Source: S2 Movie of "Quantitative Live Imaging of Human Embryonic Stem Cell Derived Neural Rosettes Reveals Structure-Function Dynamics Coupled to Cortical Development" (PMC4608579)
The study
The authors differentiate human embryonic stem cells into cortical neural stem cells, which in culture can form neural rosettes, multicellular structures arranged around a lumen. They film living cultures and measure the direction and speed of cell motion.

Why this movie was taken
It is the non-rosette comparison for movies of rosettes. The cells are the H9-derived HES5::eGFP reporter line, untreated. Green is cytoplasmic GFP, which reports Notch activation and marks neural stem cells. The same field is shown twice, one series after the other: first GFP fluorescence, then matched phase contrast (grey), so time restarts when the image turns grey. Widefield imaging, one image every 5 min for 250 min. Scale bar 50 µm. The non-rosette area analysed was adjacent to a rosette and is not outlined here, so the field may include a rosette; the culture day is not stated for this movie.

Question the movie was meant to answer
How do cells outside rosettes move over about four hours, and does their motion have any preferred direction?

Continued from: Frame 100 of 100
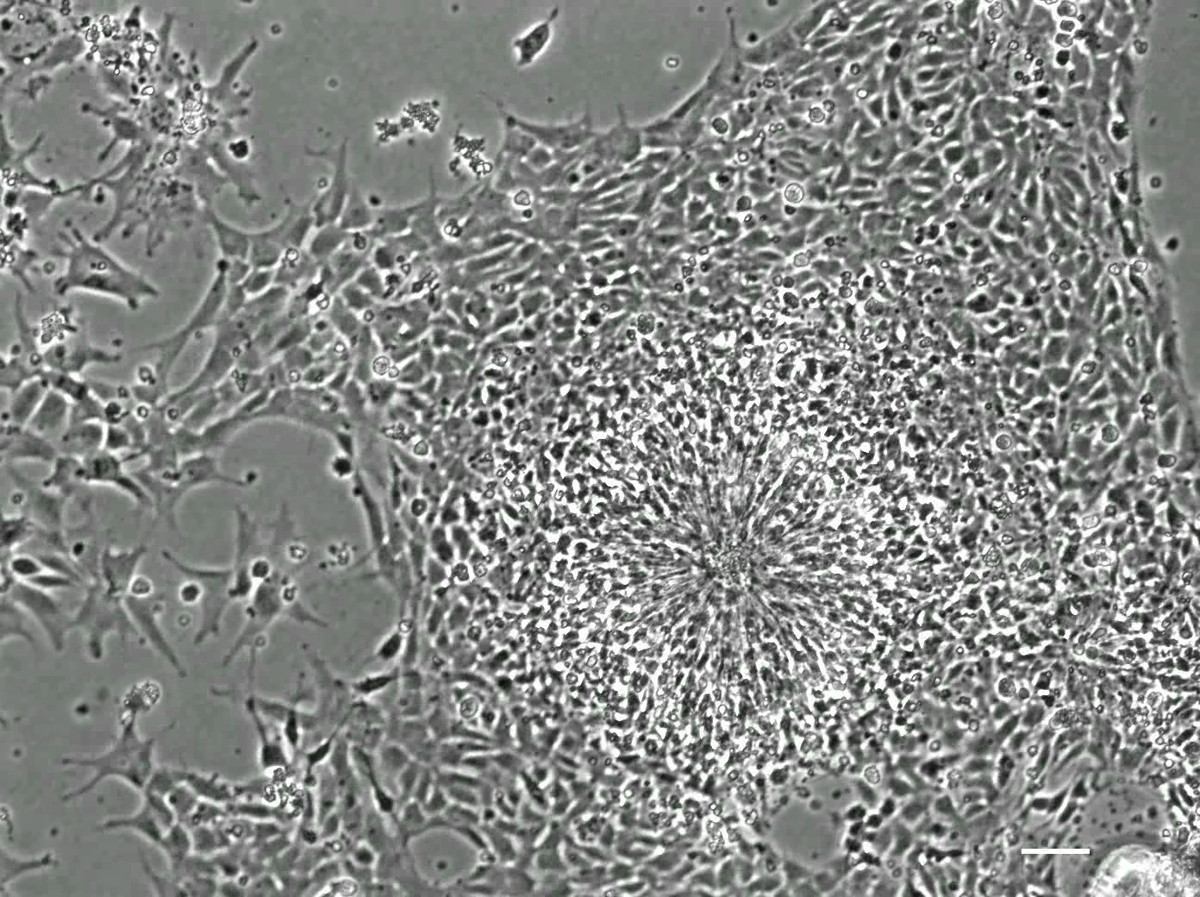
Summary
Human neural stem cells here live in two neighbouring arrangements. In the rosette, slender HES5-GFP-bright cells point at one centre, probably a lumen. Around it lies a nearly continuous sheet with weaker reporter. The rosette kept its centre and radial order while cell bodies moved along its radii, one sliding outward at roughly 15 µm per hour.

Outside, cells probed, pulled, divided and died. At least nine divided in view. In phase time, an isolated group was bridged to the sheet by 45 min; the sheet cell at the bridge divided at about 60 min, and the bridging cell itself at about 90 min. By 115 min only a narrow seam joined its daughters, and by 155 min the sheet-side daughter had released and settled beside the group, while a neighbour tore free and rounded into a blebbing ball. Another bridge, at the sheet's tip, formed by about 165–175 min and failed by 195 min. A sheet cell probably died around 205–215 min, and a free cell apparently crawled toward the sheet by 245 min. Most margins stayed put, but the upper border spread locally by about 20 µm.

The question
The movie answers this largely for the tissue as a whole, less so for single cells. Outside the rosette, cells mostly change shape, extend and retract processes, divide and exchange contacts within tens of minutes, with little net travel (frames 56–100). Apparent motion in the sheet runs at roughly 6–17 µm per hour, depending on the time step and including shape change, and over an hour only about a third of the path becomes net displacement. The upper and right-hand sheet drift by about 1 µm per hour, so there is no direction shared across the field. A strip below the large gap and rosette does slide about 3–7 µm per hour toward the large gap's side. Within the rosette apparent motion is about 20% faster along radii than across them; beyond about 150 µm from its centre that difference disappears. The analysed area is not outlined, and single-cell tracking would still be needed for individual paths.

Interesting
First, HES5-GFP is strong in the rosette but weak in the continuous sheet (frames 1 and 51), yet weakly labelled sheet regions keep dividing (frames 53–97). Rosette order may sustain Notch signalling, or the sheet cells may be differentiating or another type. I am sure of the divisions and fairly sure of the contrast, less of its cause, because thickness adds brightness. Confocal imaging with staining for cleaved Notch, PAX6, Ki67 and neuronal markers, plus Notch inhibition, would test this.

Second, the link between sheet and isolated group was lost through division of the bridging cell along the bridge's axis, after which one daughter left the sheet (frames 66–82). Division could thus reshuffle contacts without long-range crawling. I am fairly sure of the division, unsure how much contraction helped. A histone marker with membrane labelling, traction force microscopy and myosin inhibition would help.

Third, cells converge on a smaller focus beside the main rosette and, less clearly, on a patch at its flank, where a few reporter-positive cells also fan around one point in the GFP series. These may be further rosettes. I am moderately sure, as their clarity varies with focus. Staining for ZO-1 and N-cadherin in optical sections would show lumens, and longer filming whether they fuse.

